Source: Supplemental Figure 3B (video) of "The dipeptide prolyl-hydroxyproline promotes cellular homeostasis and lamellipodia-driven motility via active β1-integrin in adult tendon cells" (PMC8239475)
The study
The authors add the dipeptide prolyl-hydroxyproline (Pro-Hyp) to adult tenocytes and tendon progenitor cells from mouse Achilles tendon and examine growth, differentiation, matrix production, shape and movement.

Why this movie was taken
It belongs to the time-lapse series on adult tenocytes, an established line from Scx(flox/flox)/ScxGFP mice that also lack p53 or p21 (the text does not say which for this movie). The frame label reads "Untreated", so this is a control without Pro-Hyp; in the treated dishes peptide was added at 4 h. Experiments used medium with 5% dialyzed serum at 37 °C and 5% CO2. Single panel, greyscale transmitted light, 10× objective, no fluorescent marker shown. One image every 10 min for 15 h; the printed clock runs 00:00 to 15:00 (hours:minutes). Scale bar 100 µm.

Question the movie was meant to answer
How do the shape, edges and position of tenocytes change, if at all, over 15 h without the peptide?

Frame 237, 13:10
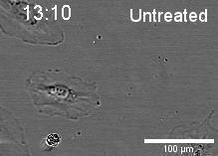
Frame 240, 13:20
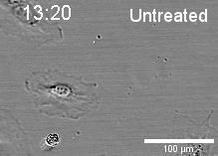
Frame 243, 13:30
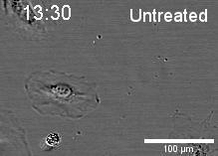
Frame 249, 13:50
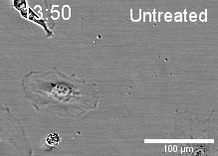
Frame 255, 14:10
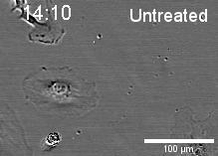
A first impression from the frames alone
Spread tenocyte collapses to a refractile spindle within one interval, then reflattens in under an hour. Seen: the broad lamella with its last corner fold (13:20) loses that fold at 13:30. It is a thick refractile spindle by 13:40, a narrow-necked spindle at 13:50, a fan at 14:10 and a flat granular cell by 14:30. The other two cells keep their shape, so this is local to one cell. Established: fibroblasts can retract abruptly when adhesions fail under myosin tension, and dividing cells also retract and respread while tethered. Inference: the round trip of about 50 min fits either tension-driven detachment or a division centred outside the field. The earlier slow advance of the front and delayed following by the body would fit a cell building up strain before release. An untreated control containing such an event also means that a similar event in a peptide dish cannot be credited to the peptide by itself.

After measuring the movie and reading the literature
Edge tendon cell probably dividing, not collapsing
One flat tendon cell at the corner of an untreated dish thickens into a bright spindle and flattens again within about an hour, probably because it is dividing, although its chromosomes and most of its other half cannot be seen.

What cannot be tested comes first. Chromosomes are unmarked, the cell is cut by the field edge and the clock covers its centre, so division cannot be proved. This is one event in one cell, in one of five movies.

The event itself is real. The upper-left tenocyte has a broad lamella until 13:10, a corner fold at 13:20 and no visible edge at 13:30. At 13:40 and 13:50 it is a bright-rimmed spindle; a fan spreads at 14:10 and the cell is flat by 14:30. Texture below the body rises from 18.4 at 13:30 to 40.9 at 13:40 and 52.1 at 14:00, then falls to 24.0 at 14:30. Background and the other two cells stay level, and there is no focus jump or large drift.

The likeliest explanation is division, at about 0.75. At 14:00-14:20 two bodies are joined by a neck. The left rim in rows 5-7, clear of the clock, never falls below 53 in the spindle images but drops to 22 and 27 at 14:00 and 14:10. The edge then returns within about 5 µm of the old corner, and a small flat cell lies beside a bright-rimmed structure at 15:00. That the neck is a furrow and the second body a sister is inference. Withdrawal on fibres followed by daughters refilling the mother's footprint is known (PMC7614879).

Several results weaken this. The cell stays spindle-shaped, and elongated mitosis was under 5% on flat dishes in one study of other cells (PMC4872764). The forward granule ends only about 12 µm ahead, and its identity is unproved. The corner darkens at 13:20-13:30 before the spindle forms, leaving room for a neighbour. Recoil after adhesion failure can look like mitotic rounding (PMC10165398) and might also reuse the footprint; it fails mainly on the two bodies. The first reader named both options; strain build-up remains untested.

None of the four other movies shows the round trip (0 of 4); two edge cells thin and do not reflatten. All four are peptide-treated after 4 h and were mostly viewed hourly, so no rate or treatment comparison is possible.

The source passages and supplement read do not mention the event. Fig 6A shows this field only at 04:00 and 15:00, and Fig 7 shows other assays. The remaining point, that one control movie contains a large shape change of probable mitotic origin, is minor.

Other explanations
1. Tension-driven adhesion failure, recoil and respreading of one undivided cell: about 0.15.
For: abrupt, local; partial adhesion loss can drive myosin-dependent rounding in interphase (PMC10165398); surviving fibres could also guide a return to the same corner, so footprint re-use does not separate the two.
Against: two joined bodies at 14:00-14:20 and a second structure at 15:00. Thinning edge cells in 3A and 3D stay thin, but that is only 2 cells, both mostly peptide-treated. Strain build-up is untested.

2. A neighbour overlaps or displaces the cell: about 0.08.
For: the corner darkens before the spindle, and the second body could be a neighbour.
Against: the cell's own edge vanishes and its own body becomes refractile; no newcomer is seen crossing it by 13:40.

3. Death, focus jump, splice or medium disturbance: about 0.02.
Against: flat cell with a defined edge at 15:00; neighbours and background unchanged; continuous clock.

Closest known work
Nearest opened: PMC7614879. Control MCF10A cells in transmitted light round up on retraction fibres; daughters respread and re-occupy the mother's footprint. Same sequence; differs in cell type and in having both daughters in view. Nothing is left as new except a single cropped tenocyte example.
PMC4872764 (opened): elongated mitosis, more prominent in mesenchymal cells in 3D collagen, but under 5% on 2D dishes, which speaks against a spindle-shaped mitosis here.
PMC10165398 (opened): interphase rounding resembling mitotic rounding; enzyme-induced in HeLa; supports the main rival.
PMC7521479 (opened): division axis follows the interphase long axis.
Abstracts only: PMC9106588, PMC6122981, adhesion disassembly at mitotic entry.
No tenocyte-specific description found.

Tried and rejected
Axis kymograph: dominated by clock text. Tile counts: affected by focus-dependent contrast and debris; not able to detect divisions alone. Weakest-rim test over rows 2-16: minima of 3 and 0 at 14:00-14:10 lie where the rim passes behind the clock, so only rows 5-7 are used. My first claims of a 23 µm lasting granule shift and of 13:00 as a calm baseline were narrowed. Nuclear count and cell area not possible on a cropped cell.

